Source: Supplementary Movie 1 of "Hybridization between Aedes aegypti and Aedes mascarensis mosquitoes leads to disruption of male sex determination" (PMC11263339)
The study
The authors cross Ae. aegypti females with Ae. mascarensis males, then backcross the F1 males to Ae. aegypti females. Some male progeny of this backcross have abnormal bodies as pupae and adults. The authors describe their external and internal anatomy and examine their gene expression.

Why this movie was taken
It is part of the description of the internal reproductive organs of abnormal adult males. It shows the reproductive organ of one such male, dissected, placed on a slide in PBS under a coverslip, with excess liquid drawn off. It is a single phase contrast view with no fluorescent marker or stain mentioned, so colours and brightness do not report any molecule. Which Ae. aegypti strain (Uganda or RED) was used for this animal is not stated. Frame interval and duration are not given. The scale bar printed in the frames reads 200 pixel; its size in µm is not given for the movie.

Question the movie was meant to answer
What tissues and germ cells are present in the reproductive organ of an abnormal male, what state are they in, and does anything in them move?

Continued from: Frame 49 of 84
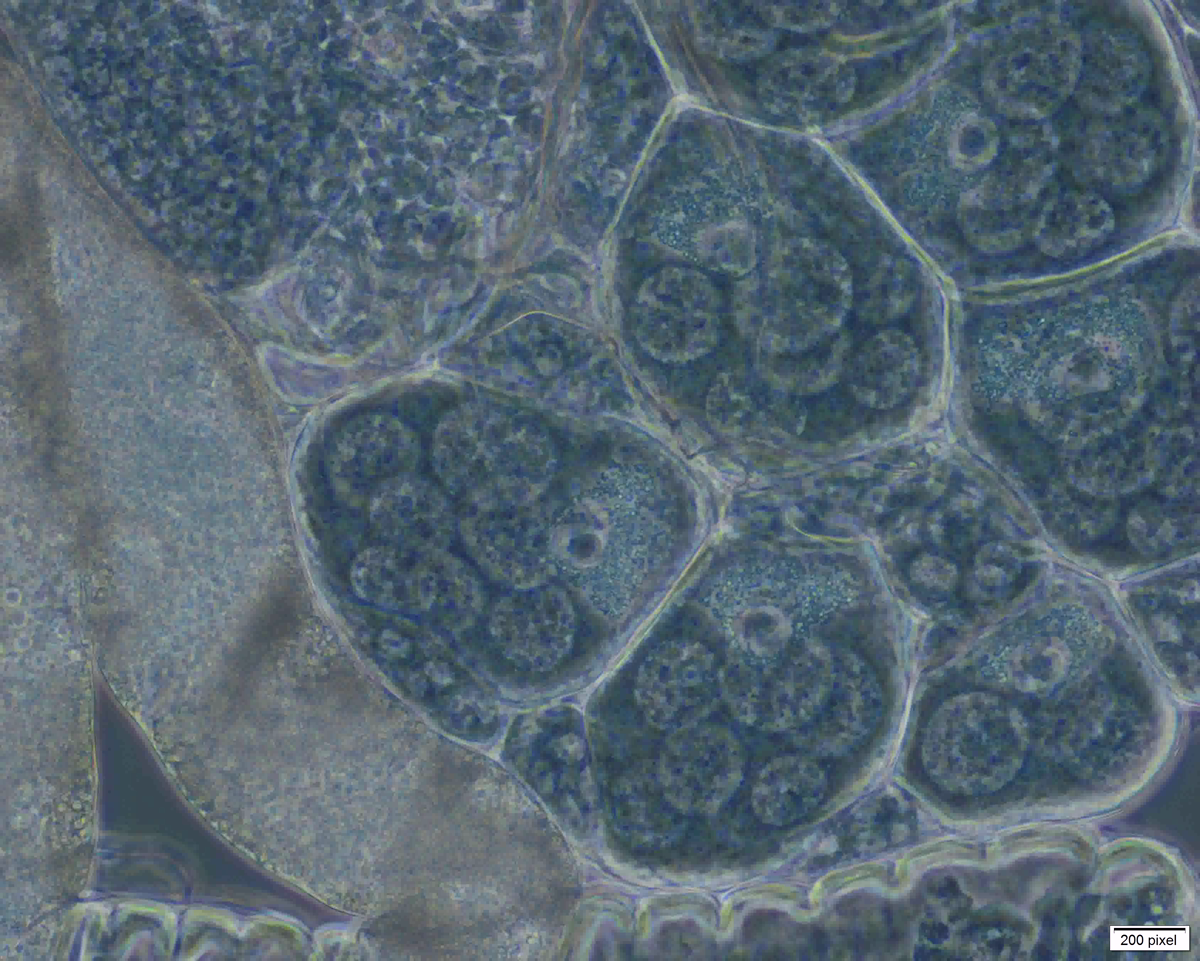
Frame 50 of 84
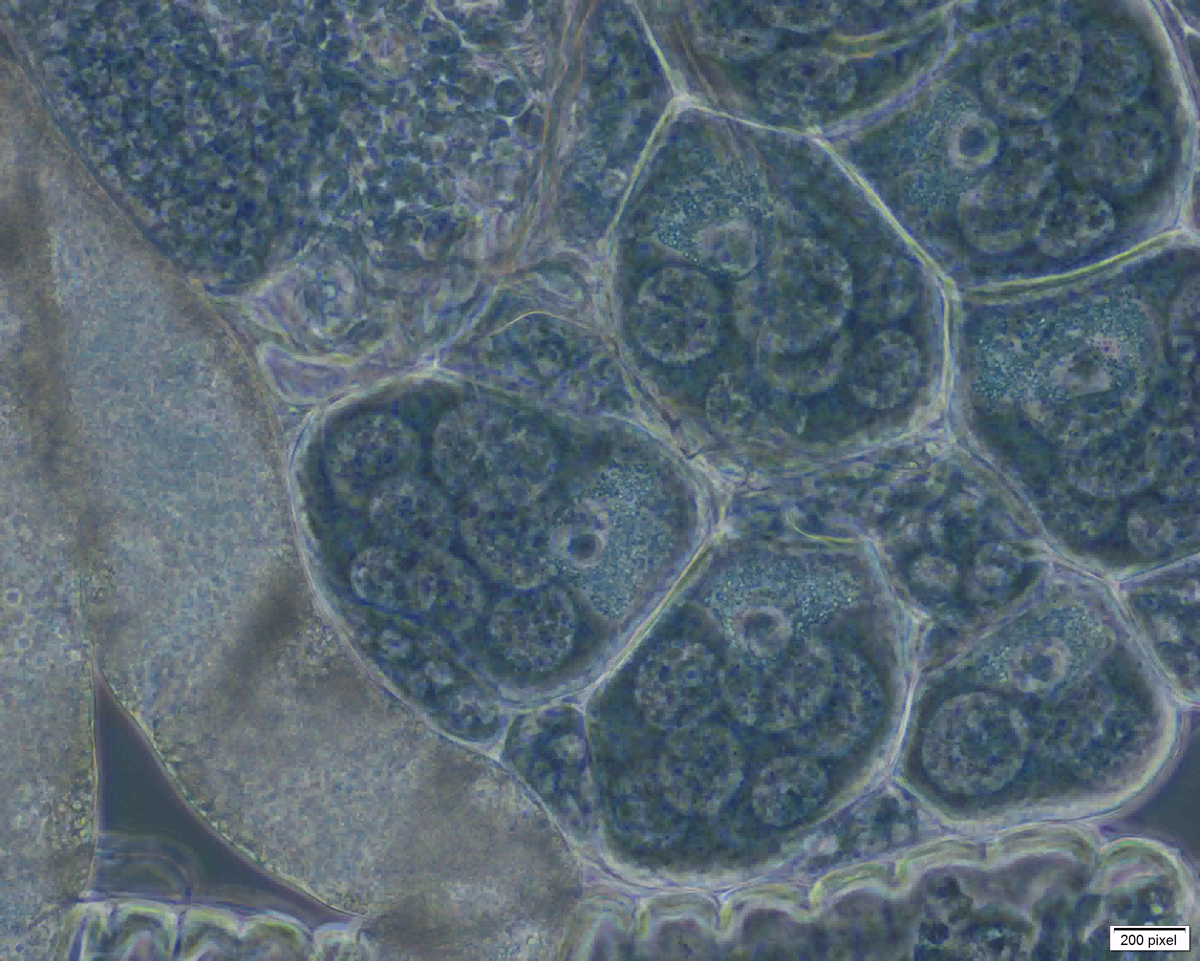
The sperm-like tails show clearly as long strands at the inner edge of the lobe. Pale, curved strands now fan out against the fibrous sheath, beside rounded cells with sharp bright rims. The same place has rearranged since the start, so active tails probably do reach well beyond the basal pocket, although focus also affects which strands can be seen. In the pocket, the coil keeps its rings around the same bright centre, with outer strands in new positions. The arch over the small follicle is now a narrow, lens-shaped outline.

These differences build up over several frames and appear together at another whole-picture refresh, so they do not show repacking within a single step. They fit confined flagella bending back and forth without net progress.

The fibrous sheath beside the lobe holds its course, which makes a large muscle contraction less likely but does not exclude a small twitch. The oocytes, nurse cells and gland-like lobes do not visibly change.

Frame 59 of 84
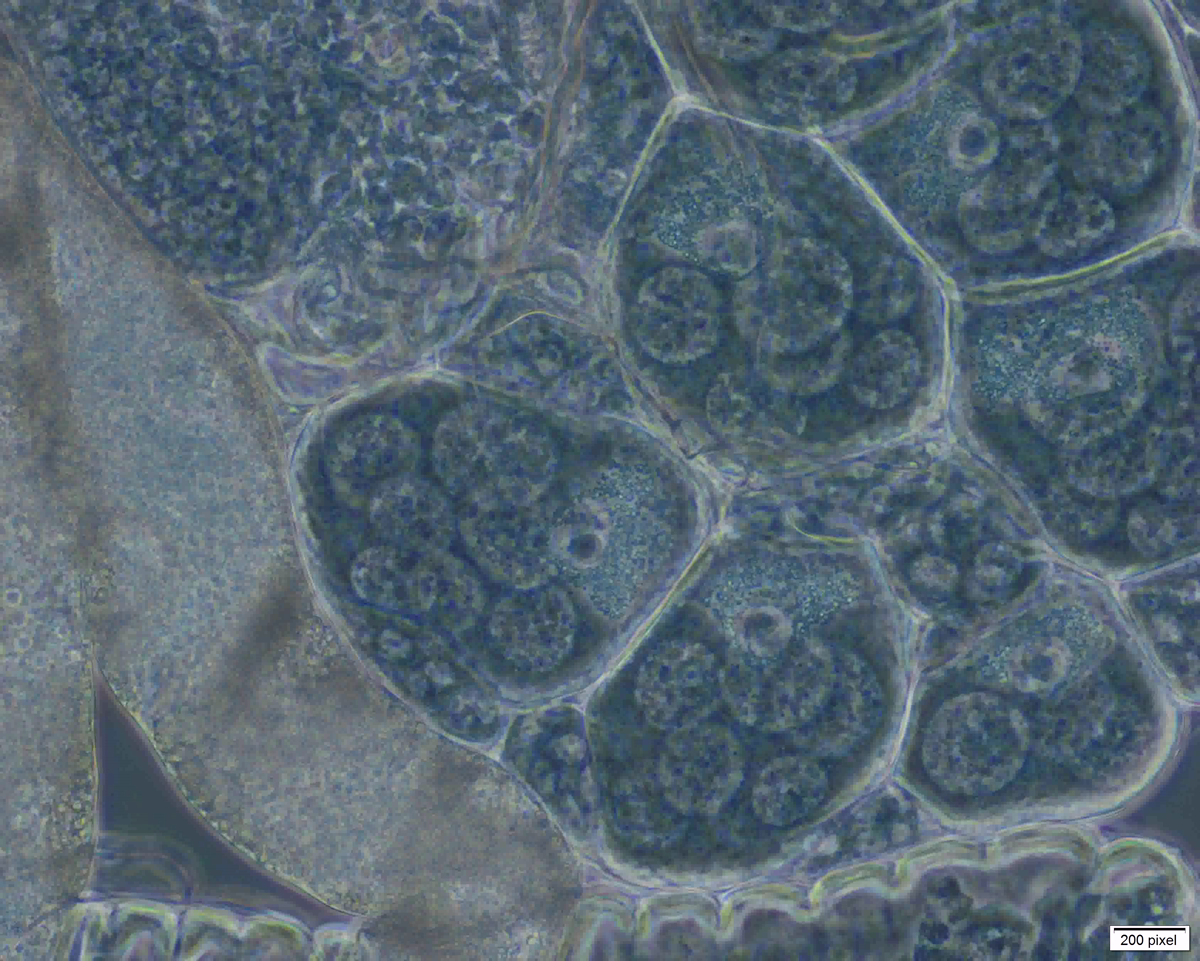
The sperm-like tails keep bending in the basal pocket and at the inner edge of the presumed testicular lobe. The coil's outer strands shift to one side, but its bright centre stays fixed. At the inner edge, the fanned strands change into a column of short, pale bands beside the sheath, as if tails have swung to a new angle. The lens-shaped loop over the small follicle shortens to a rounder oval. The thin line beneath that loop and the nearby follicle walls keep their positions, so the force is still local.

Normal Aedes aegypti sperm are thin and about 335 µm long (PMC12217529). The coil is only about a quarter as wide as the large neighbouring follicle. Mature previtellogenic follicles of normal females reach about 100 µm (PMC8099868); if these are similar, a full-length tail would be more than ten times longer than the coil is wide and would have to wind to fit. No single tail can be measured here.

The oocytes, nurse cells and gland-like lobes do not visibly change.

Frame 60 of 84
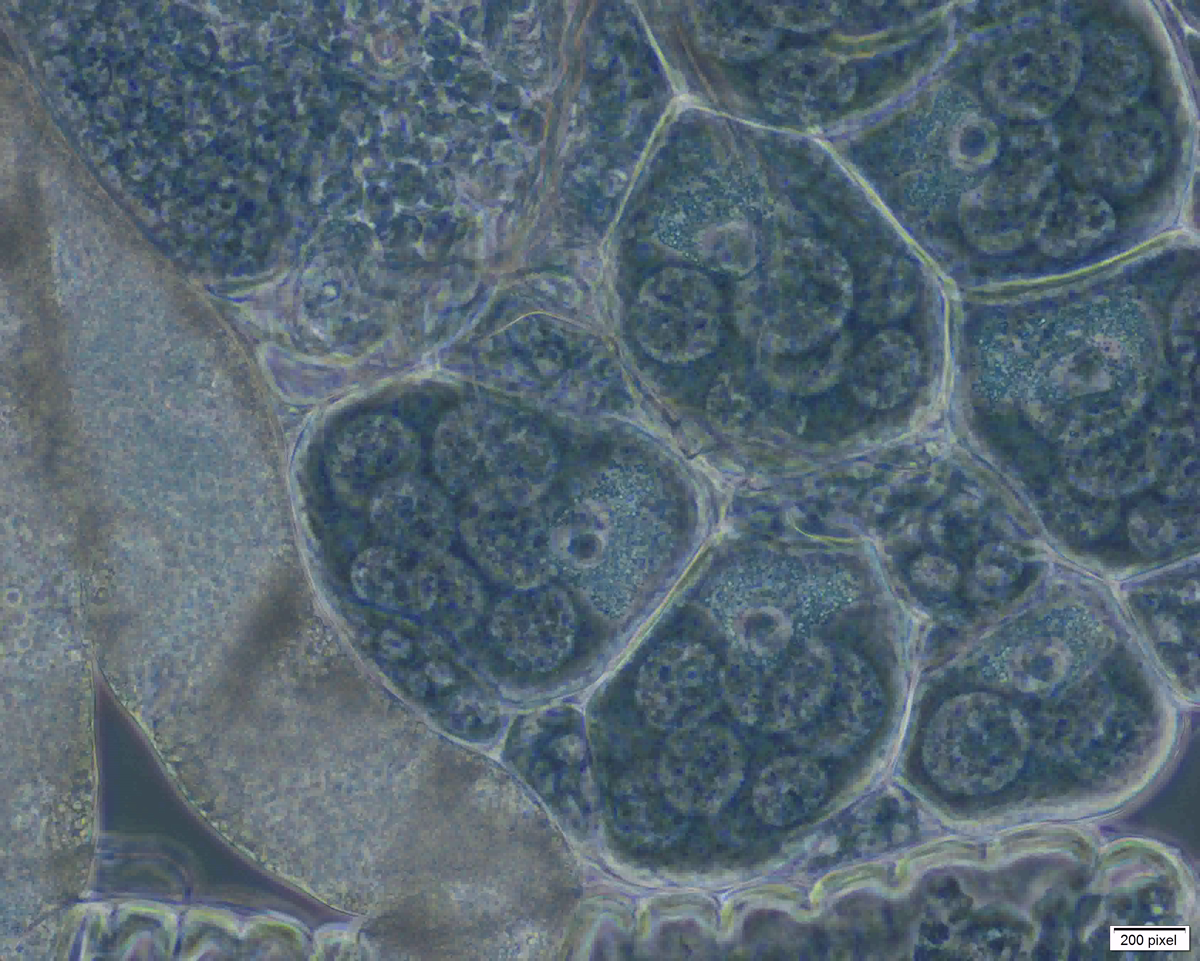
The sperm-like tails remain wound around the same bright centre in the basal pocket. The centre now stands out more strongly and the surrounding rings are crisper, but the spot never left, so this is not the return of a packing that had been lost. A fixed spot amid moving fibres could be the axis about which tails wind, or a cell or droplet trapped among them; the movie does not tell these apart. At the inner edge, the pale bands beside the sheath remain but are redrawn as short curved strokes.

The oval loop over the small follicle loses its clear outline and becomes an arch over mottled strands, while the thin line beneath it holds still. Just above the coil, the round cells' outlines and the bright gaps between them shift, as expected if moving tails press on them or carry them slightly through focus. As in earlier refreshed frames, these changes cannot be timed to a single step.

The oocytes, nurse cells and gland-like lobes do not visibly change.

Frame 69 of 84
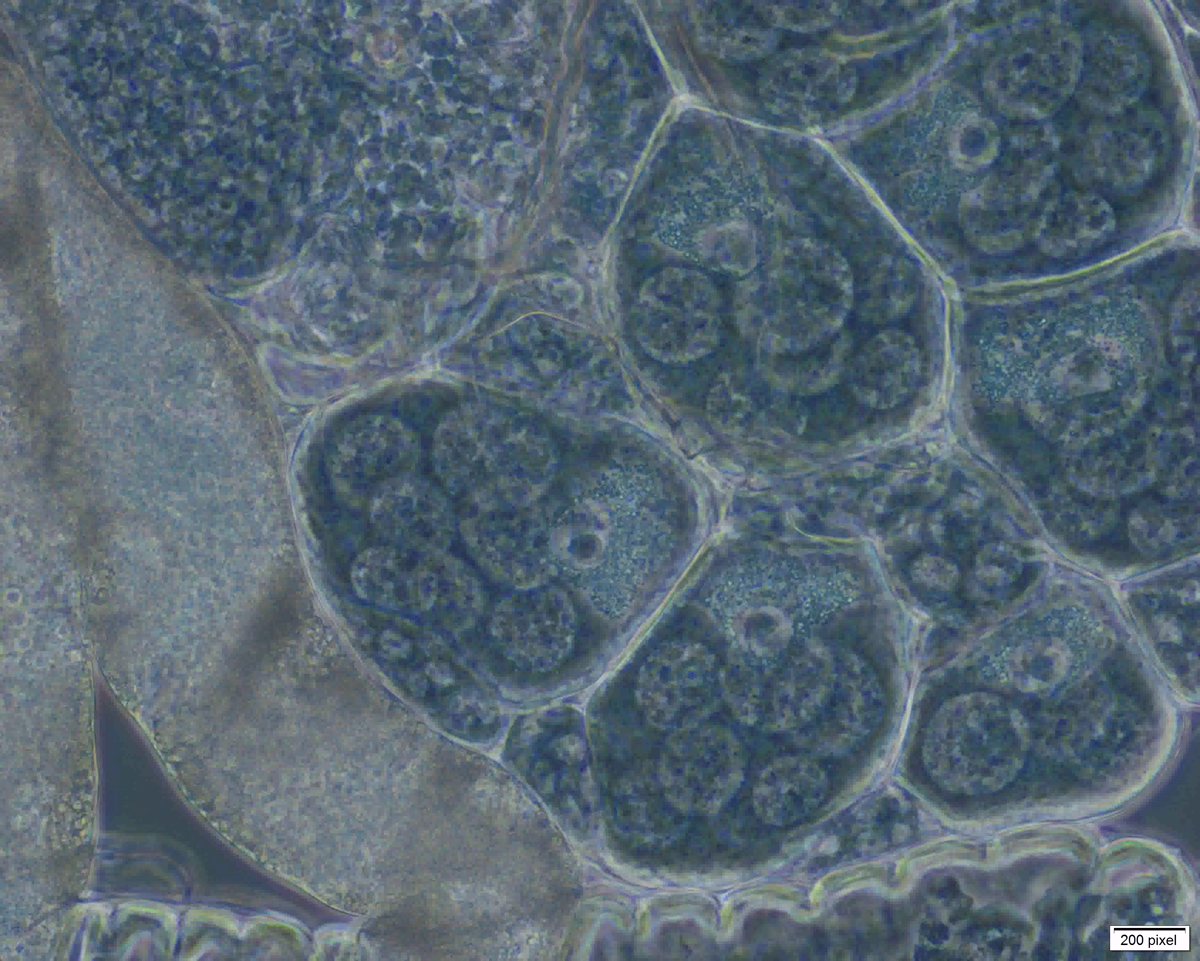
The sperm-like tails go on bending, with no clear decline since the early frames in either the basal coil or the inner edge of the presumed testicular lobe. In the pocket, the bright centre weakens but persists in the same place while the strands around it change, and again there is no net travel. At the inner edge, the column of short bands breaks into a looser patch of pale strands among rounded cells, so active tails probably still lie there too.

Over the small follicle, the mottled arch changes into an arch with a round loop at one end, and a small bright body beneath it at frame 65 fades into a narrow bar. The thin line beneath stays fixed. The loop might be tails curling in a narrow gap, or the wall of a small duct that flexes around moving contents; no connection to the lobe is visible, so the movie does not settle this.

Round cells bordering the coil shift slightly. The oocytes, nurse cells and gland-like lobes do not visibly change, so movement remains limited to the fibres and the cells around them.

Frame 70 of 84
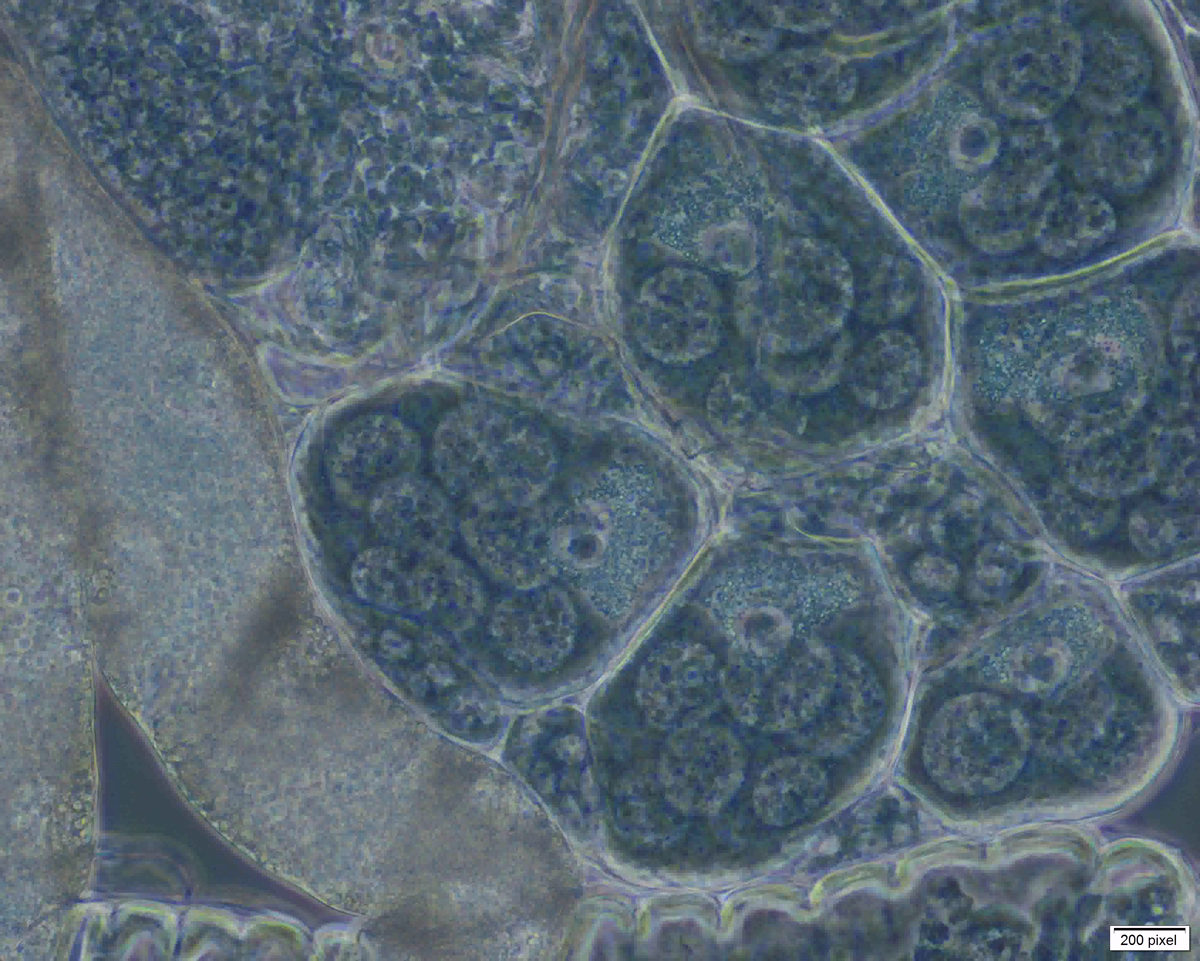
The sperm-like tails hold a narrower-looking, mottled coil in the basal pocket, with upper strands reaching toward the round cells. Its bright centre is weaker than at frame 60 but still in place, so the coil keeps its centre while the fibres around it rearrange. At the inner edge, pale strands now run obliquely between rounded cells and the sheath, another new arrangement there. The step again coincides with a refresh of the whole picture, so how fast the tails moved is not shown.

Over the small follicle, the arch and the round loop at its end largely persist, and a small bright body becomes clearer at the other end. The thin line beneath holds still. Continuity of the arch fits a narrow duct or sac with contents at least as well as loose tails.

Just above the coil, several round cells show sharper outlines and bright gaps, probably because moving tails nudge them into focus, although the refreshed picture also sharpens edges. The oocytes, nurse cells and gland-like lobes do not visibly change.

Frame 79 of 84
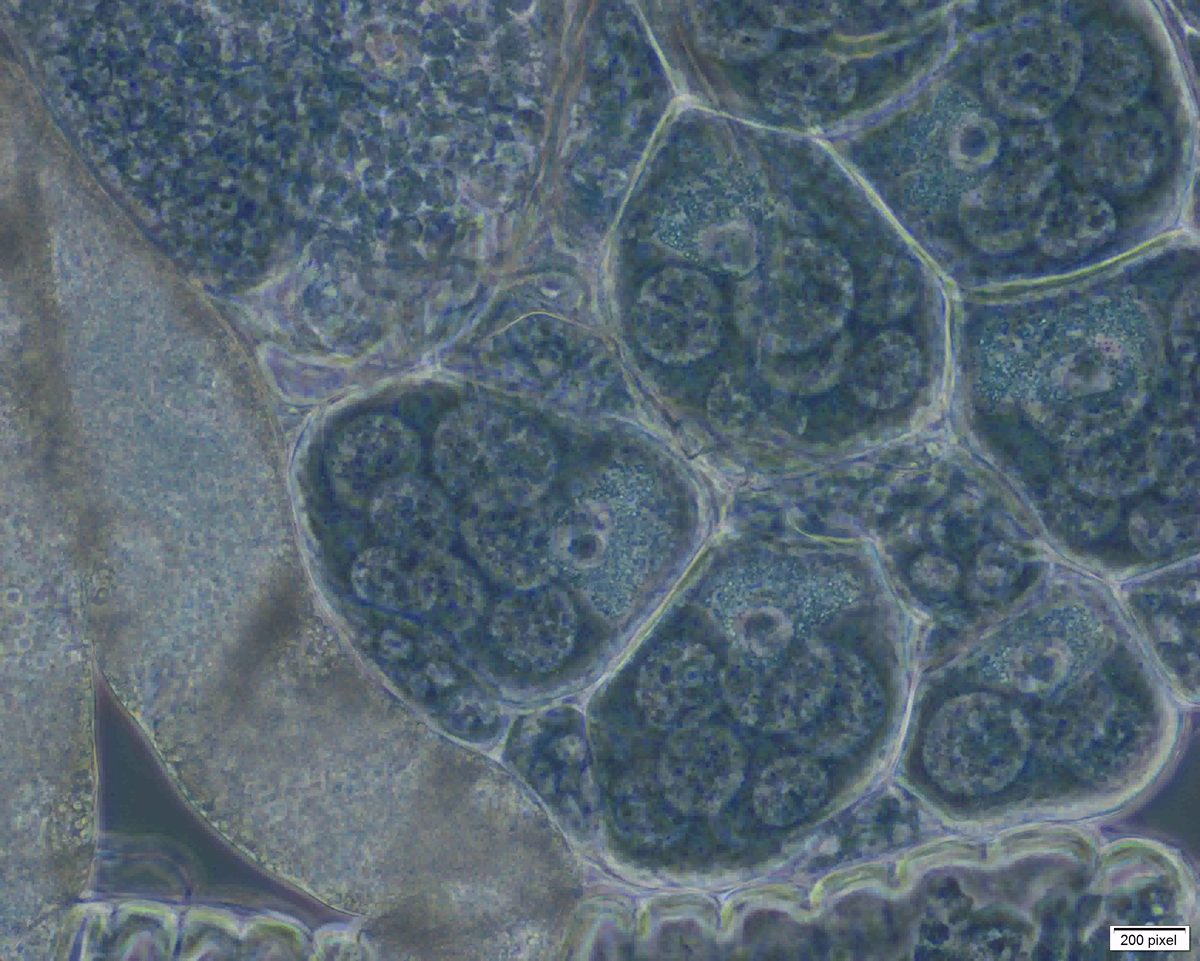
The sperm-like tails are still bending late in the recording, so whatever powers them has not visibly run down. The basal coil passes through more mottled arrangements and then looks rounder, but its small pale centre stays present and in place throughout. At the inner edge of the presumed testicular lobe, the oblique strands change into patchy, more upright ones beside the sheath. Neither site shows fibres streaming away, as expected for active flagella packed too tightly to swim out.

Over the small follicle, a bright body seen at one end of the arch since frame 70 shifts inward and widens into a crescent by frames 78 and 79, while the arch above it stays continuous. A narrow duct or sac that flexes, with material moving inside it, fits this well. The bright body could be a cell, a droplet or a tail loop turned toward the viewer.

The round cells bordering the coil shift slightly; the oocytes, nurse cells and gland-like lobes do not visibly change.

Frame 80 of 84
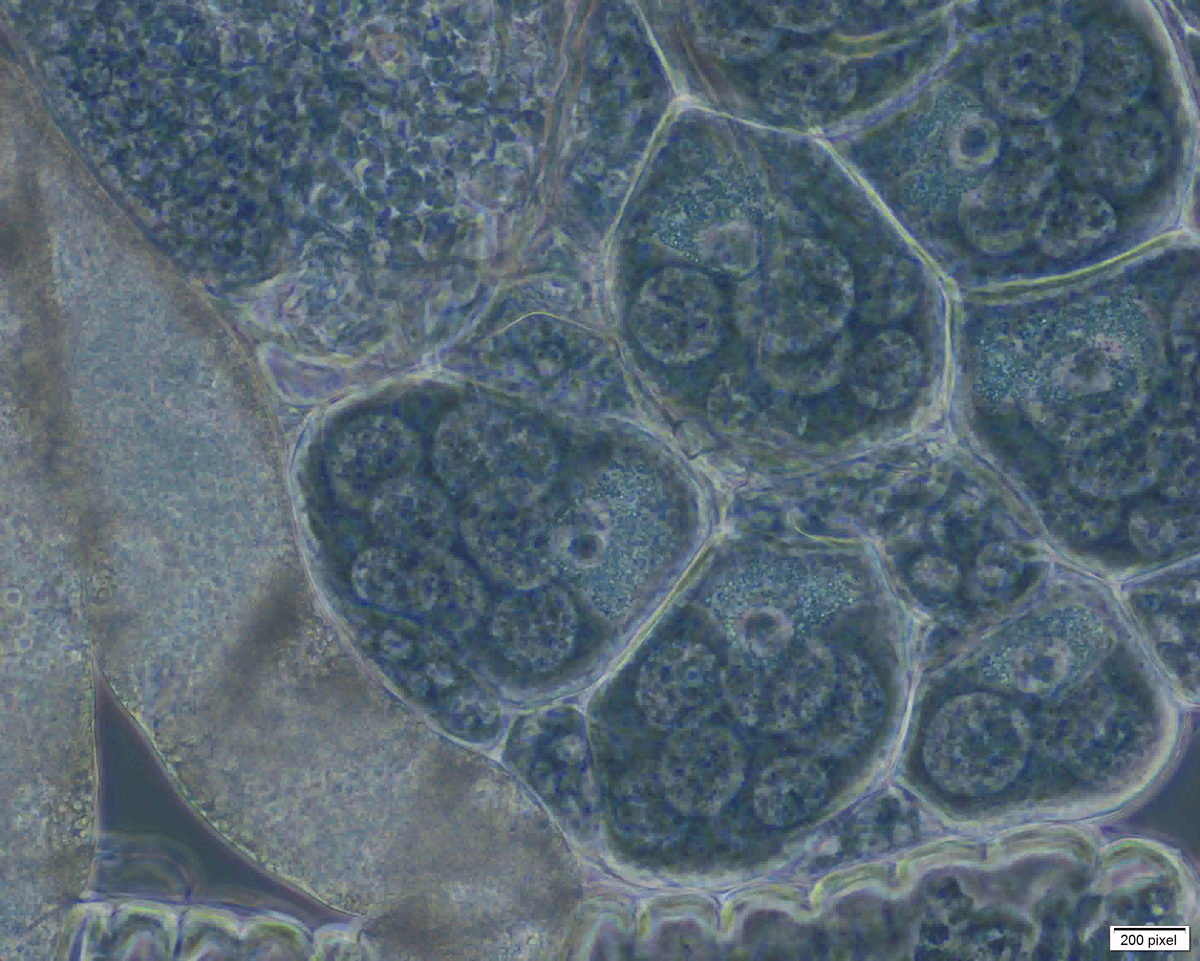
The sperm-like tails still wind around a bright centre in the basal pocket, with curved strands arching up toward the round cells of the presumed testicular lobe. The ring-like cell just above the coil, which had become indistinct, shows a clear rim again, so tails have probably pushed it back through focus; the cell need not move by itself. At the inner edge, upright pale strands still lie among mottled cells beside the sheath. These changes appear at another refresh of the whole picture and cannot be assigned to one frame step.

Over the small follicle, the arch remains. The bright body beneath it becomes fainter and streakier but keeps its dark crescent border, so the same object is probably still there. A tail loop turning or contents shifting in a flexing duct both remain possible.

The thin line beneath, the oocytes, the nurse cells and the gland-like lobes do not visibly change.

